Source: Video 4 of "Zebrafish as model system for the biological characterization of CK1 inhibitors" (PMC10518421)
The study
The authors test whether zebrafish embryos can be used to evaluate small-molecule inhibitors of the kinase CK1δ. They treat embryos with inhibitors or inject morpholinos against the two zebrafish CK1δ genes (csnk1da, csnk1db), and examine development and the heart.

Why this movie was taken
It belongs to a set of heart movies of inhibitor-treated and morpholino-injected embryos. This embryo (TüAB wild-type strain) was injected into the yolk at the fertilized egg stage with a standard control morpholino. It is a single panel showing the heart region of a living embryo, immobilized in 2.5% methylcellulose, filmed in transmitted light on an inverted stereo microscope with a colour camera. There is no fluorescent marker; colours are natural. The related figure shows hearts at 72 h post fertilization; the age is not printed in the frames. Frame interval and scale are not given.

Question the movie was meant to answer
What do the shape, movement and blood content of the heart look like in an embryo injected with the standard control morpholino?

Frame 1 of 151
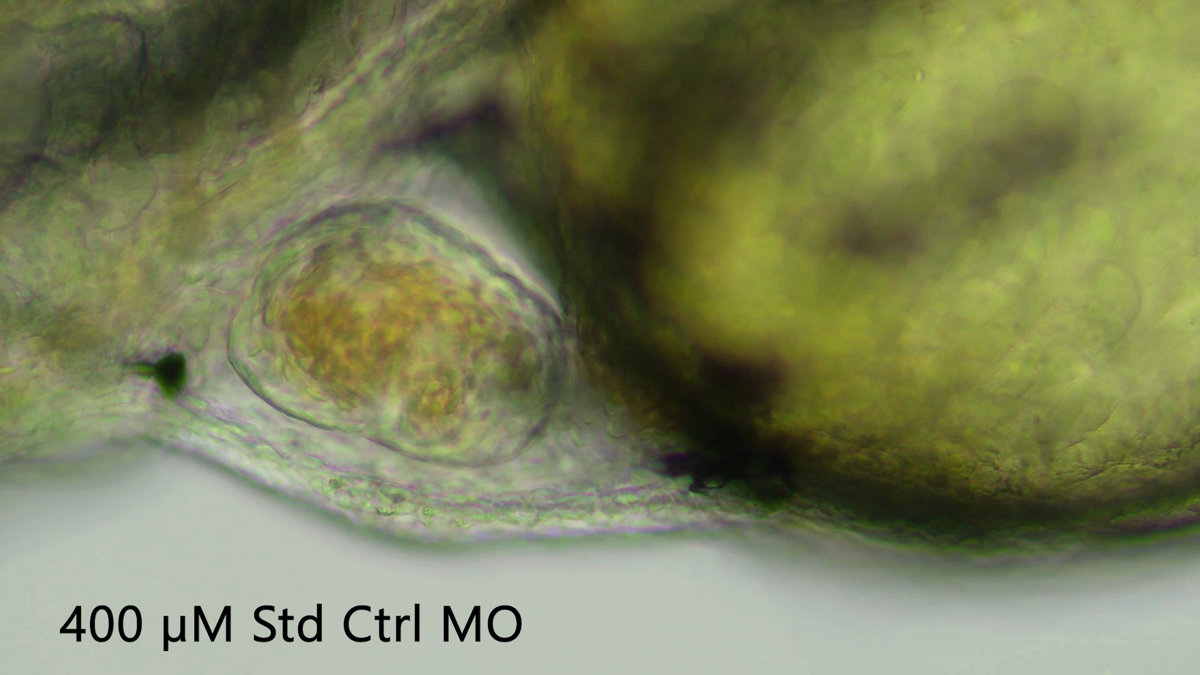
The embryonic zebrafish heart pumps blood in series: venous blood enters the thin-walled atrium, crosses the atrioventricular canal into the more muscular ventricle, and leaves through the outflow tract toward the gill arches. Calcium-triggered contraction of the myocardium drives each beat, atrium first, while endocardium lines the lumen and forms the valve. The standard control morpholino should have no target in the zebrafish, so this embryo tests whether injection and oligonucleotide load alone disturb the heart, giving the baseline for judging CK1δ knockdown.

Here the heart has formed a compact, looped organ between head and yolk, its chambers overlapping within one oval outline. Haemoglobin in packed erythrocytes supplies natural contrast: one large pool fills most of the head-side lumen, and a smaller pool lies ventrally, toward the yolk. The large pool is probably a filled ventricle, since it lies on the head side inside a thick pale wall; the small pool is probably blood at the atrioventricular inlet or left in a contracted atrium. A single frame cannot settle this; the order of filling and emptying will. The pericardial cavity fits fairly closely around the heart, and the ventral body wall bulges little, so there is no obvious oedema, a usual sign of failing circulation. Blood has clearly reached the heart, but contraction and flow remain to be shown.

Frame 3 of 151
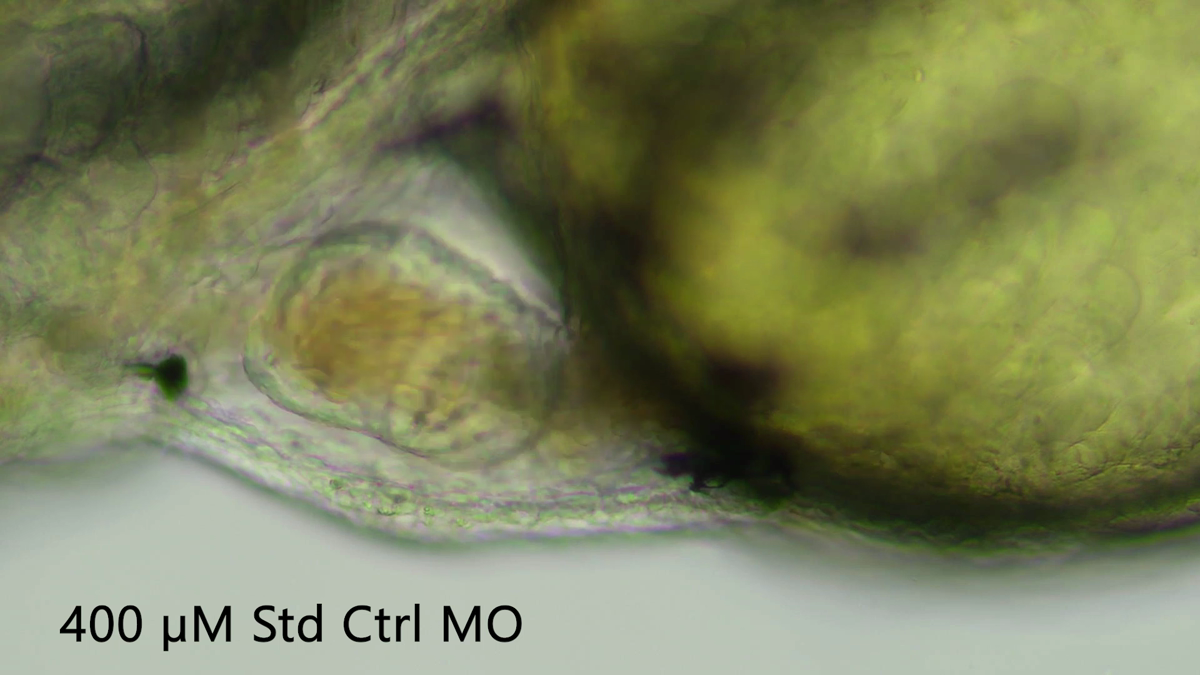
The heart is beating: the head-side chamber has begun to contract, its wall drawing inward from the head and dorsal sides while the space around it in the pericardial cavity widens. Its blood pool shrinks, and the erythrocytes, distinct as single cells at first, smear into streaks, so they are moving fast within one exposure. The pale rim between blood and outer surface broadens, as expected when shortening cardiomyocytes thicken the wall.

A thick-walled, head-side chamber that squeezes a dense blood pool behaves as expected of a ventricle entering systole, which supports that assignment. Meanwhile the small ventral pool loses its compact ringed form and its cells spread out, while blood colour appears between heart and yolk. That would fit an atrium relaxing and starting to refill from the venous inflow, in counterphase to the ventricle. The exit to the outflow tract is not resolved, so ejection is inferred, and a full cycle is needed to confirm the chambers.

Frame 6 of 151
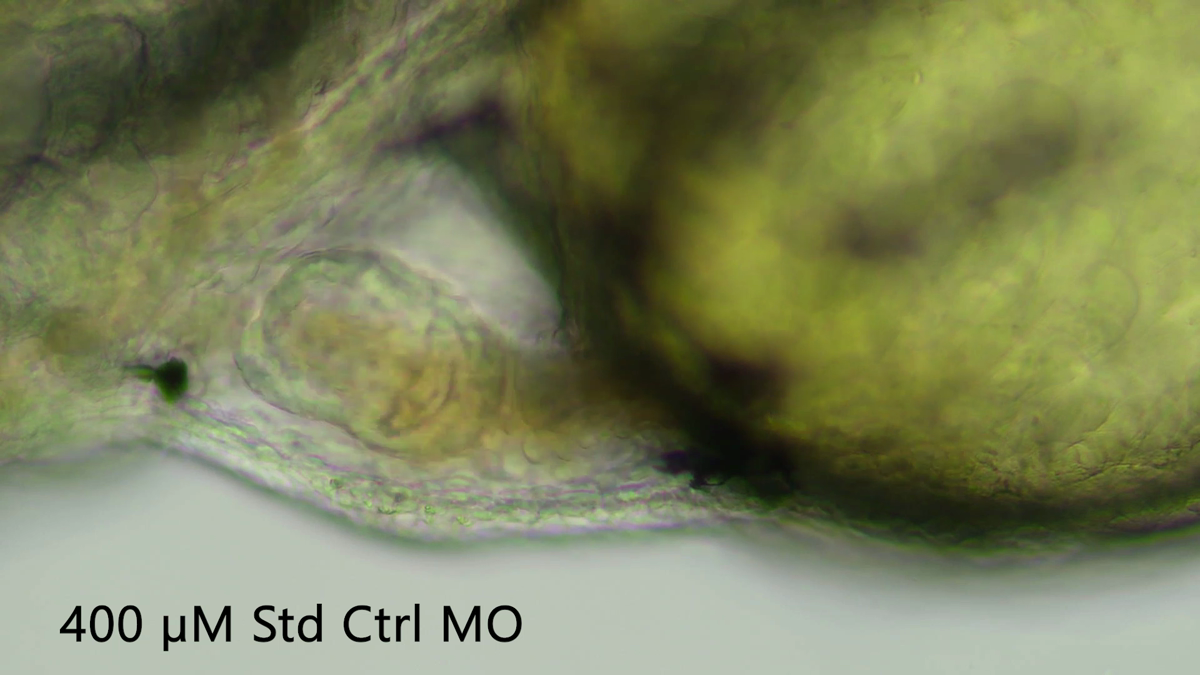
The head-side chamber carries its contraction close to completion: within three frames its erythrocyte pool shrinks and pales to a thin residue, while the pale wall around it thickens and its dorsal surface pulls away from the pericardial roof. A thick wall closing on a nearly emptied lumen strengthens the reading of this chamber as the ventricle in systole.

At the same time blood gathers at the yolk-side end of the heart and becomes continuous with the blood-coloured region against the yolk, where venous return would enter. This is probably the atrium filling as the ventricle empties. Ventricular contraction inside a confined pericardium could help draw blood in. However, the region against the yolk has already gained most of its blood by frames 3–4, before the ventricle has emptied far, so atrial relaxation under venous pressure may be enough to start the inflow.

Curved dark folds now stand out where the two pools meet, perhaps atrioventricular canal tissue or overlapping chamber wall. Backflow through the canal could also add blood to the yolk side; cell paths are too blurred to exclude it.

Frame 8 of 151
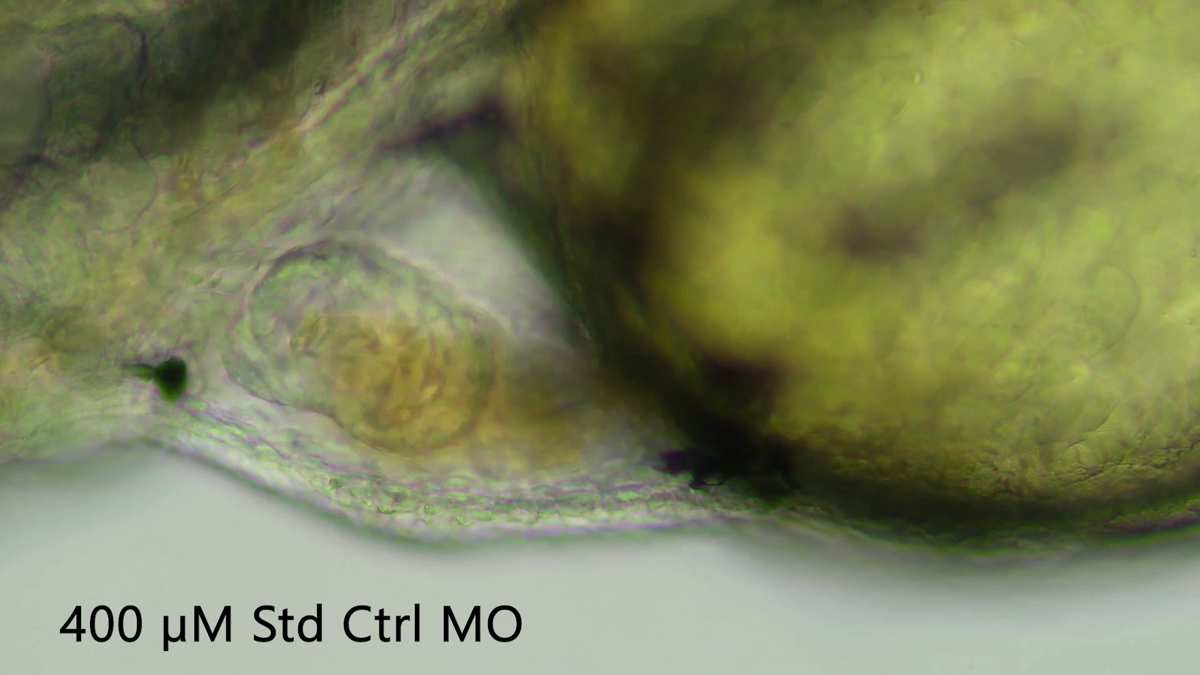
The atrium is probably nearing the end of filling while the ventricle sits close to its smallest lumen. Blood at the yolk-side end of the heart gathers over two frames into a dense, rounded pool with a smooth, thin rim, still continuous with the blood lying against the yolk. Venous return therefore seems to be stretching a compliant wall. Erythrocyte outlines now show within the pool, suggesting that flow slows as the chamber fills; the curved dark lines I read as canal tissue or folds may be partly packed cells.

The head-side chamber holds only a small streak of blood inside its thick, pale wall, so ejection looks nearly complete. Its outer surface nonetheless shifts slightly back toward the head and dorsal side. This could be early ventricular relaxation or simply displacement by the swelling atrium. If the chamber assignment is right, atrial contraction should next drive this pool headward into the ventricle; that transfer is not yet visible.

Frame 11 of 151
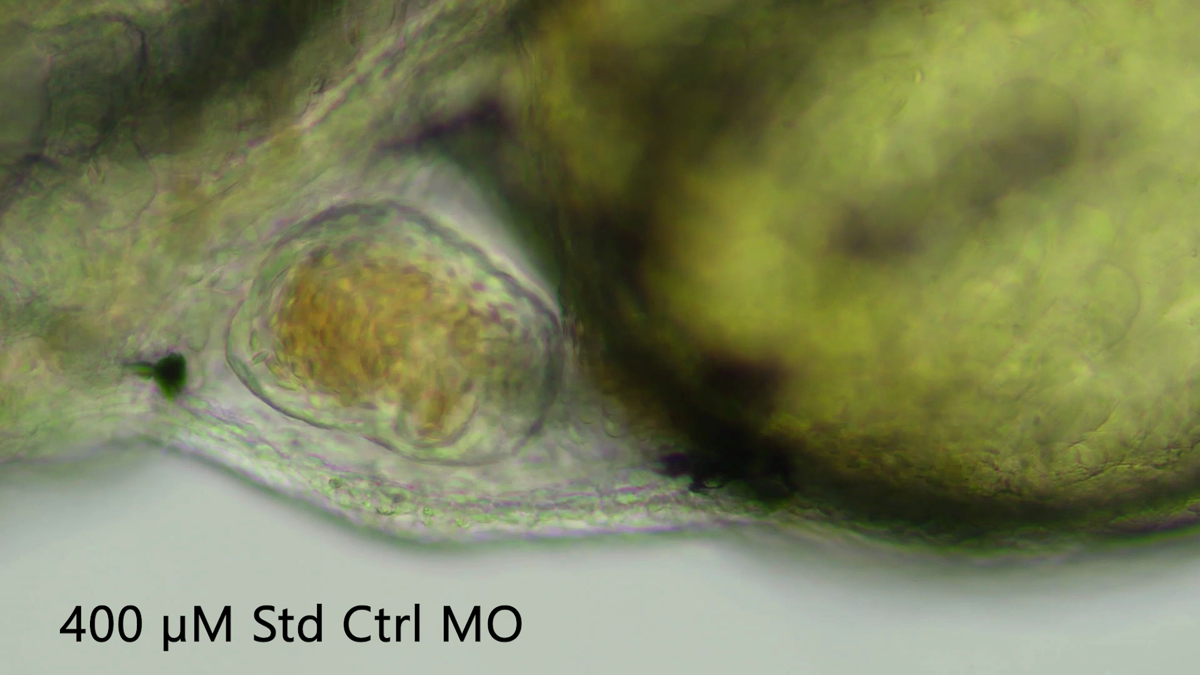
The atrium contracts and fills the relaxing ventricle, the transfer I predicted. Blood next to the yolk thins first, then the dense pool streaks headward, and by the end erythrocytes pack the head-side chamber while the yolk side is nearly clear. The ventricle expands to meet the pericardial roof, and its wall looks thinner around the full lumen, as expected of relaxed myocardium being stretched. The order, yolk-side chamber then head-side chamber, strongly supports the atrium-ventricle assignment.

Individual erythrocytes become sharp again, so the blood is almost still, probably at end-diastole just before systole. A small ringed pocket still holds blood ventrally, probably at the atrioventricular canal or in the contracted atrium; valve leaflets are not resolved. Since the blood beside the yolk faded with this emptying, it was probably partly atrial lumen, not only venous inflow. The heart now closely resembles frame 1, so one beat spans about ten frames.

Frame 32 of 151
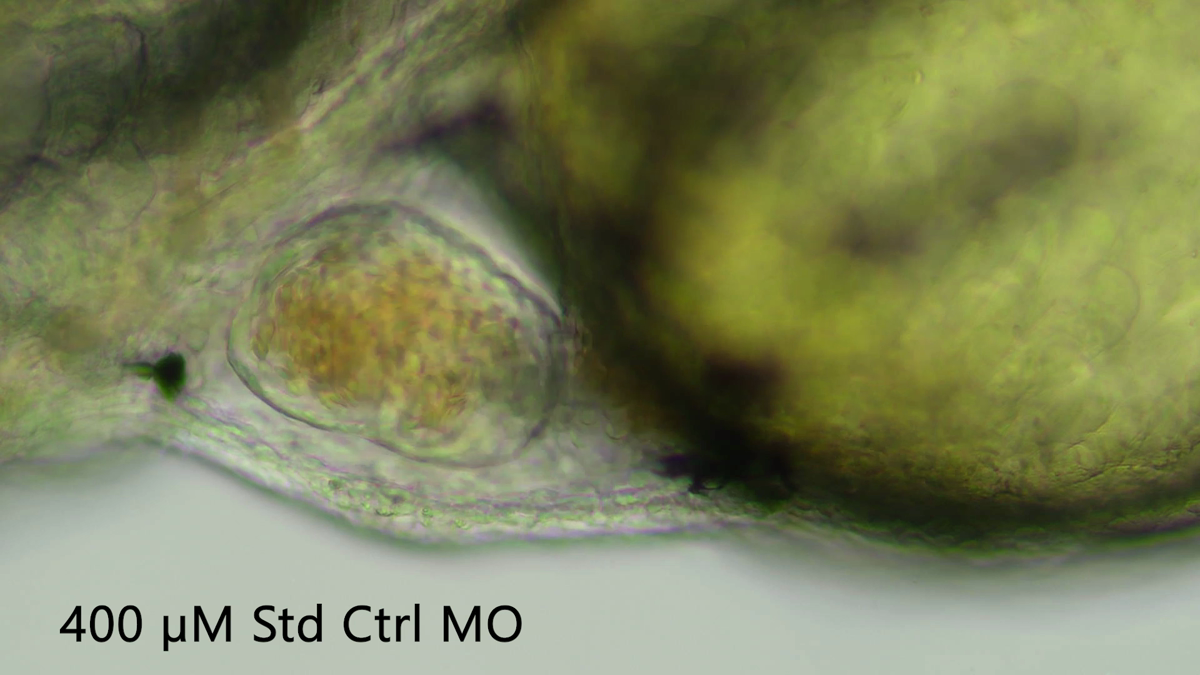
The control heart keeps a steady pumping rhythm: the ventricle is full and almost still at frames 11, 22 and 32, so each beat takes ten to eleven frames, with one atrial transfer per ventricular ejection. That is what intact atrioventricular conduction would produce. The phases are unequal. The ventricle empties over about five frames, whereas the atrium refills it within about two or three, much as in frame 11, consistent with a brisk atrial contraction into a relaxed ventricle.

As systole starts, ventricular erythrocytes streak while cells in the small ventral pocket stay sharp. The pocket is probably sheltered from the main stream, which argues against strong early backflow, though later leakage remains possible. The curved folds return beside this pocket during ejection, so they are more probably atrioventricular canal tissue than the packed cells I suggested at frame 8. The ventricle still refills to a similar size, and the pericardium shows no swelling, so performance appears stable.

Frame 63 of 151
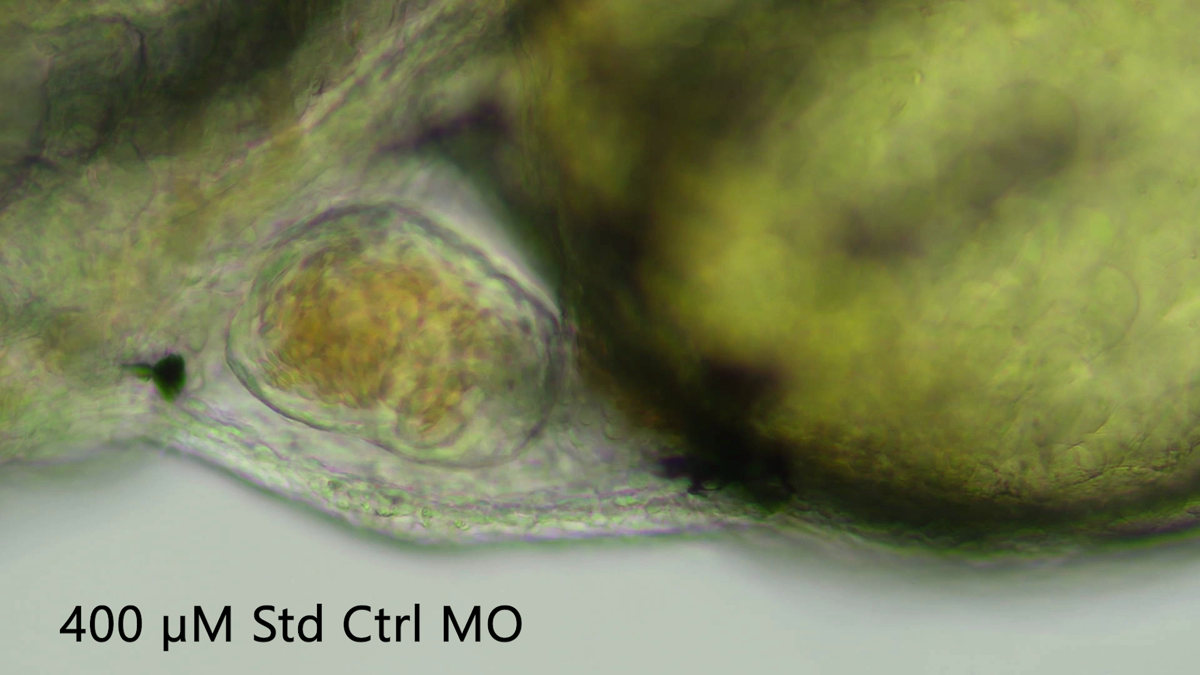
The control heart continues to beat without visible decline. The ventricle is full again at frames 53 and 63, so five beats since frame 11 average just over ten frames each, and the atrium still fills while the ventricle empties. A steady interval with a repeated chamber sequence fits a stable pacemaker and intact conduction.

This beat clarifies how blood returns. Blood begins to gather between heart and yolk at frame 54, while the ventricle is still almost full and the space above it has hardly widened; that space opens clearly only at frame 55. Inflow then streaks into the space vacated as the yolk-side end of the ventricle draws headward. Atrial relaxation under venous pressure therefore probably starts the return, and suction within the pericardium could only add to it later.

During the rapid transfer, blood already occupies the ventricle while a dense pool remains ventrally, which then shrinks into the small ringed pocket. The pocket is therefore probably residual blood in the atrium or atrioventricular canal. The ventricular pool at frame 63 is about as large as in frame 32, and its cells are sharp, so filling is ending and systole has not clearly begun; neither oedema nor blood depletion appears.

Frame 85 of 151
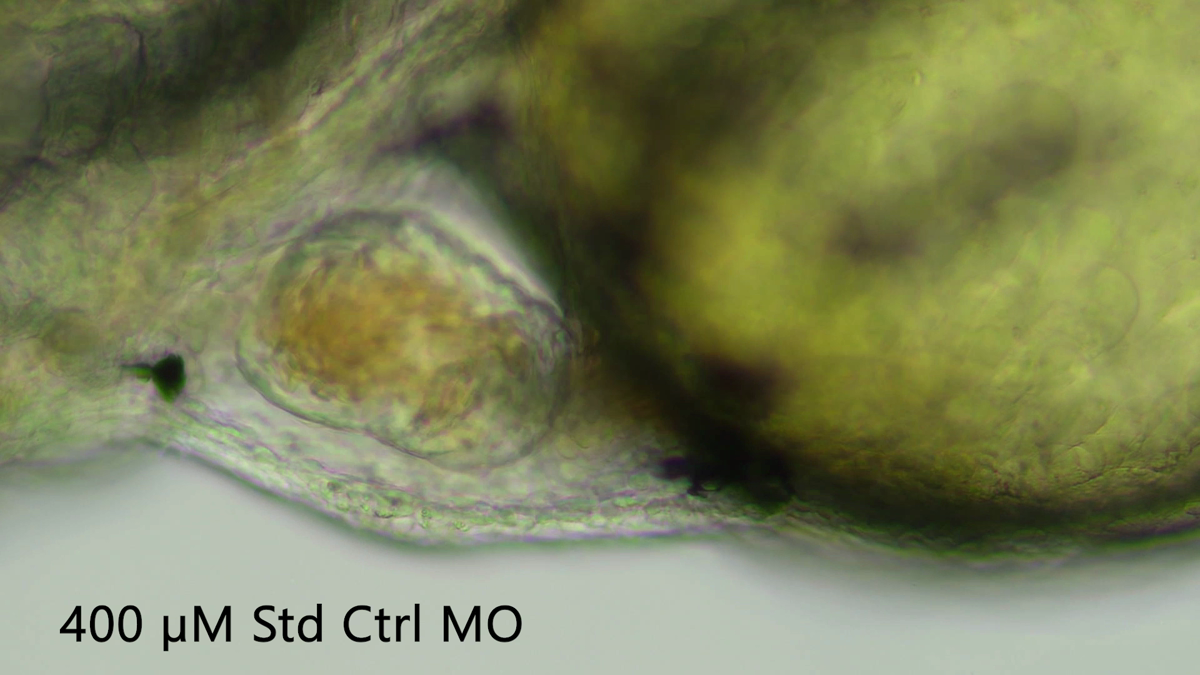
The control heart completes two more beats at its established pace: the ventricle is full and nearly still at frame 84, about 10.5 frames per beat since frame 63. Rhythm, ejection and refilling show no visible decline, and the pericardium remains unswollen.

This beat shows more of the filling route. At frame 83 blood forms a continuous, hooked column from the ventral pocket, around a pale partition and into the ventricle, its cells blurred by fast movement. The pocket is therefore probably the atrioventricular inlet, and the partition canal cushion tissue or folded ventricular wall. This refines my earlier view of the pocket as sheltered: it lies in the inflow path during filling and is quiet only in early systole.

Blood also begins to streak headward at frames 80–81, while the yolk-side pool is still dense. That could be early filling as the ventricle relaxes, before the main atrial push, although an overlapping atrium could look similar.

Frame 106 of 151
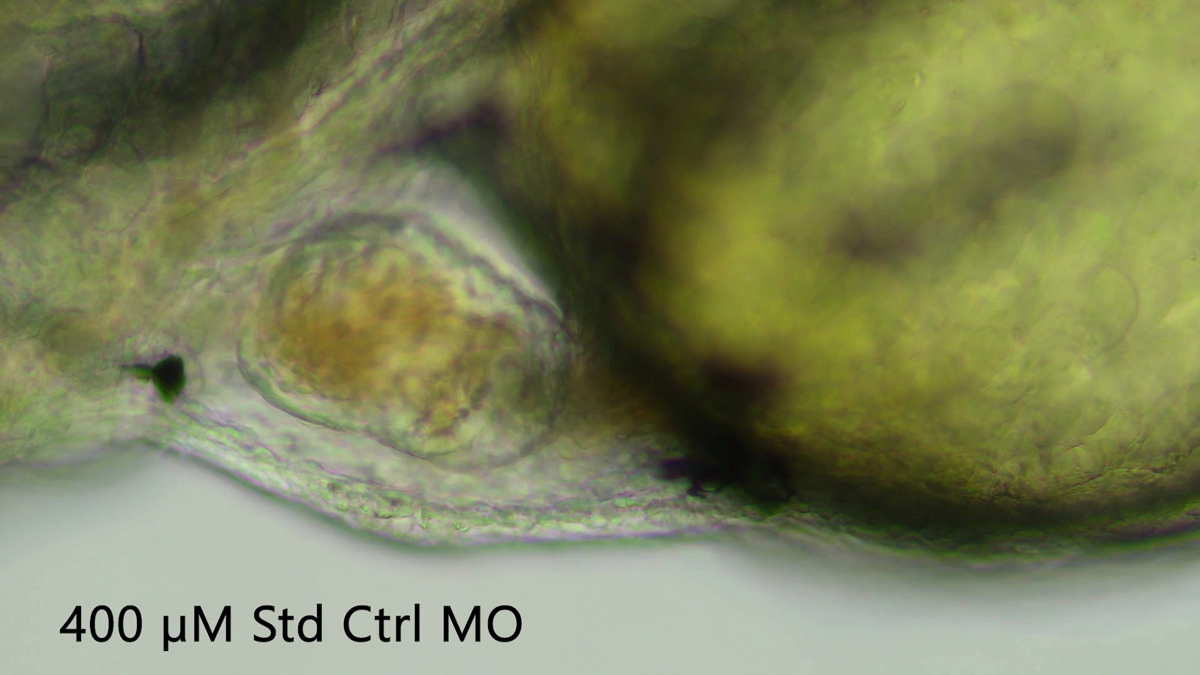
The control heart holds its rhythm through two more beats: the ventricle is full and nearly still again at frame 105, 21 frames after frame 84, so the interval remains about 10.5 frames. By frame 106 its erythrocytes are blurring again as the next systole begins. Ventricular filling and emptying look unchanged, and the pericardium remains unswollen.

Late in ventricular emptying, two curved edges frame an almond-shaped patch at the presumed atrioventricular inlet (frames 99–101). They blur at frame 102 and are hidden under fast-moving blood at 103. These are probably endocardial cushions or a canal fold that holds its shape until atrial blood rushes through, though leaflets and a seal are not resolved.

At frame 103 dense blood sits over this inlet while the head-side ventricle is still pale, yet it is full two frames later. Most filling therefore coincides with atrial emptying, so the early headward blood I noted at frames 80–81 was probably minor inflow or overlapping atrium.

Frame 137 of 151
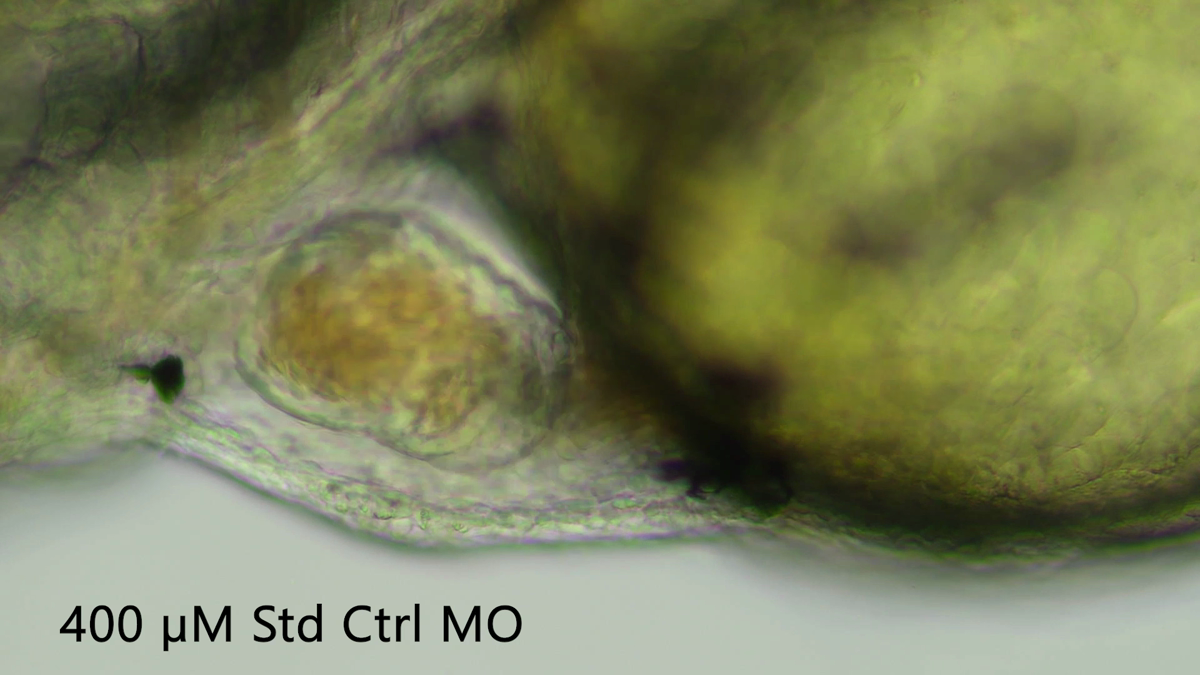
The control heart keeps its pumping pattern: the ventricle is full and its erythrocytes nearly still again at frame 136, 31 frames after frame 105. Three beats at about 10.3 frames each show no measurable slowing. End-diastolic filling, near-complete emptying and the close-fitting pericardium look unchanged, so neither pump failure nor oedema is developing.

The atrioventricular inlet changes shape with the beat. At full filling it is a rounded pocket packed with cells (frame 136); as systole starts it narrows obliquely (frame 137). In the preceding beat a similar narrowed pocket gives way to a slender slit with two curved edges by frame 129, while blood gathers near the yolk. The slit broadens by frame 131, before blood sweeps through in a hooked column at frame 135. The folds I placed beside the pocket at frame 32 are therefore probably its own edges: canal endocardium or cushions, drawn together early in systole. They already separate at frames 130–131, while the ventricle is still finishing its emptying, so the visible gap does not simply track opening of a valve. The filling atrium may stretch the inlet, or overlapping atrium may contribute; leaflet closure remains unproven.

